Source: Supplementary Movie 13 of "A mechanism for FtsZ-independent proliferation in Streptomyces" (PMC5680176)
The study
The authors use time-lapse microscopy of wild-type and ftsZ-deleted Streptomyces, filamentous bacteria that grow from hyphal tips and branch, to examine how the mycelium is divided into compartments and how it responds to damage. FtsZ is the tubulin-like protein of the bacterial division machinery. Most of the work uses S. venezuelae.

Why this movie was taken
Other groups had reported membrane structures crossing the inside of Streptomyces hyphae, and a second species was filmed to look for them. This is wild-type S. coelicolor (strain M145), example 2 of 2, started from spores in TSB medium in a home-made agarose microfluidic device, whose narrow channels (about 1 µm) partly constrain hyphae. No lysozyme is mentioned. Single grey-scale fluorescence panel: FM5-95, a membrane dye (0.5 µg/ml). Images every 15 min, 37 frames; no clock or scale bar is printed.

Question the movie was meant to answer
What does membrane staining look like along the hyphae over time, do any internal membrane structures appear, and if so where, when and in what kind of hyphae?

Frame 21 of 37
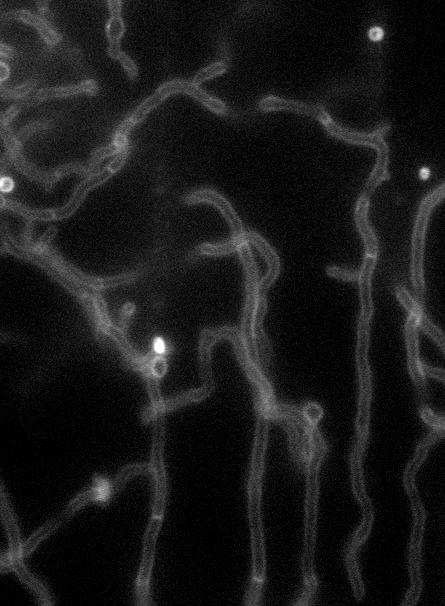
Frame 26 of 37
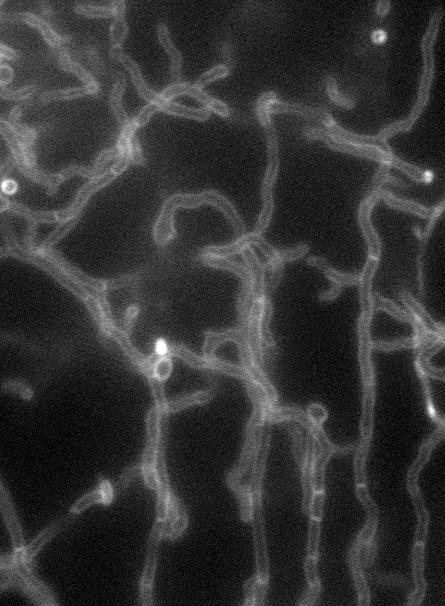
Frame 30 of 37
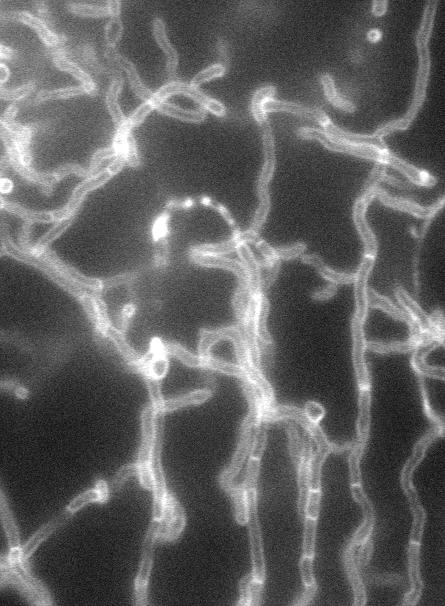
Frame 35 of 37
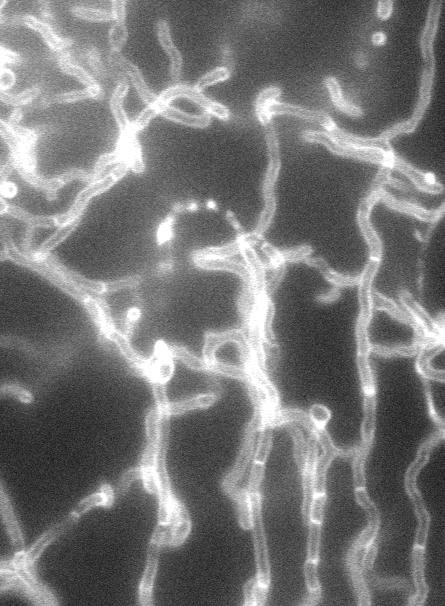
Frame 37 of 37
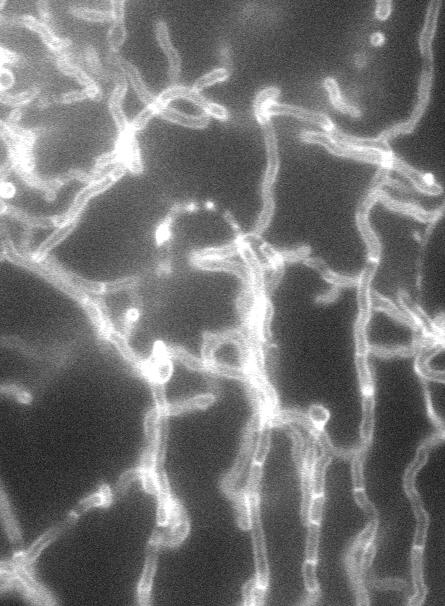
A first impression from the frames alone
Tip bursts after a long swollen arrest, and the damage stops partway along the hypha with no visible pre-existing band. Seen: the tip hooks at about frame 22, is swollen by 23, and stays wide until 28. At 29 the whole arch is a thin beaded strand, but the hypha behind the crossing keeps its width to frame 37. No transverse band is resolved at the boundary before the collapse. Established: a burst compartment should drain back to the nearest complete partition. Inference: either a cross-wall is hidden in the overlap, or a membrane or wall plug closed the hypha within one 15 min interval. Rapid damage-induced sealing would be a role for internal membrane apart from routine septation, and would bear directly on the question the movie was made for.

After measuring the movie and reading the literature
Burst hyphal tip; damage stops at hidden boundary
A bacterial filament whose tip had stalled and swollen burst between two pictures and the damage stopped where it crossed a neighbour, most likely at an ordinary cross-wall hidden in the overlap, since three of three bursts examined in two other wild-type movies ended at a cross-wall seen beforehand.

Streptomyces hyphae grow at the tip and are divided now and then by cross-walls. If a tip bursts, its compartment should empty back to a complete partition. The first reader saw a wild-type S. coelicolor tip burst, saw the damage stop partway, and saw no partition beforehand, raising the possibility of rapid sealing.

What cannot be tested comes first. There is no z-stack, wall stain or cytoplasmic marker, so neither the boundary nor the life of the rear hypha can be established.

The event is real. The tip hooks at frame 22, is about 1.5 times the shaft width by 23 and stays put for 75 minutes. Between frames 28 and 29 the shaft thins by a third to nearly a half at three of four points, brightens and beads, while a neighbouring branch does not thin. Signal beyond the tip doubles. Frame mean hardly changes. The strand ends at the crossing, with paired walls behind it, although the rear brightens more than its neighbours.

The missing partition carries little weight. A cross-wall with Movie 12 contrast would add 24 to 32 grey units; the overlap adds 58 to 103.

In other wild-type movies, three of three closely examined bursts end at a cross-wall seen beforehand: two in Movie 12, same species and dye, and one in Movie 9, S. venezuelae. One Movie 12 tip also slowed and flared first. A hidden ordinary wall is therefore the best explanation, at about 70 per cent, by analogy.

Several results go the other way. Neither of two collapses in the main movie shows a prior wall, and for the one at frames 24-25 the region was free of the crossing branch in frames 20-23, though close to the field edge. In Movie 9 a younger visible wall inside the lysed piece did not stop the damage. In Movie 12 the part below the wall lost its crisp outline around the burst.

The source paper already describes abrupt shrinkage in Movies 12 and 13, dye brightening, and wild-type lysis held at a cross-wall. It does not, in what was read, mention the swollen arrest. Cross-membranes impermeable to protein are reported, and fungal tips stop, swell and rupture around narrow channels. What is left as new is one hypha's long swollen arrest and an unresolved boundary. Damage-induced sealing is not excluded, at about 8 per cent. A wall stain, a cytoplasmic marker and imaging every few seconds would decide.

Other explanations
1. Rear hypha also damaged, or an intact-looking neighbour covers it: about 12%. FOR: rear signal +58% against +29-33% elsewhere, stacked hyphae, no cytoplasmic marker. AGAINST: no thinning or beading behind the crossing to frame 37.
2. Emergency membrane or wall plug formed within 15 min: about 8%. FOR: no band seen in 2 of 2 main-movie events; crossing/rear ratio rises from 1.37 to 1.56 at frame 29. AGAINST: lysed membrane entering the overlap brightens anyway; the overlap hides a wall; 3 of 3 other events had a prior wall.
3. Pre-existing FtsZ-independent cross-membrane: about 6%. FOR: reported in S. coelicolor, 29% of FRAP cases impermeable (PMC4909990). AGAINST: none resolved here before collapse; the beads appear after it. The same overlap limits this negative.
4. Narrow neck or branch-base sealing, as the source paper proposes: about 4%. AGAINST: frames 19-21 show the arch as the continuing leading tip, about 55 px per frame through the crossing; overlap prevents certainty.
On the arrest: the tip stops near the vertical channel border (x about 160-167). Mechanical stalling is plausible but untested.

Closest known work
Nearest: PMC5680176 (opened; source). Same: abrupt shrinkage, dye brightening, beading and containment at a cross-wall in wild type. Left as new: only the 75 min swollen arrest and an unresolved boundary in one hypha.
PMC4909990 (opened, passages): FM5-95-stained cross-membranes in Streptomyces, some impermeable by FRAP; existing barriers, not damage-induced sealing.
PMC4990651 (opened, passages): stain-impermeable barriers between live and dead segments of young S. coelicolor hyphae; no tip-burst test in the passages read.
PMC8748795 (opened, passages): S. venezuelae sepX mutant lacks cross-walls and shows frequent lysis; no single burst followed in the passages read.
PMC8262946 (opened, passages): commentary on fungal tips that stop, swell and rupture in or after narrow microfluidic channels; similar sequence, different organisms.
PMC5656841, PMC5745230 (not opened; search abstracts): wound plugging by Woronin bodies in fungi. The four searches made turned up no Streptomyces counterpart.

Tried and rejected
Looked for a prior band by averaging registered frames with high-pass filtering and by straightening the path: only the walls of two crossing hyphae. The sum test gives no excess, but the detectability comparison shows a septum could hide, so the negative was not used. Display rescaling rejected. 'Emergency sealing' was not adopted, but the frames 24-25 collapse counts in its favour and is reported as such; its upper boundary is near the field edge and poorly sampled. 'A partition always holds' was rejected: a younger wall in Movie 9 failed. The MOESM10 file was rejected as a wild-type control because lysis runs through the whole colony. Scripts in checks failed and were reworked; a check failed after its Movie 12 septum values, which are used. A septum-contrast calibration inside the main movie was noisy (1.1-1.6) and not used; at the lower end of that range a septum would be still harder to see.

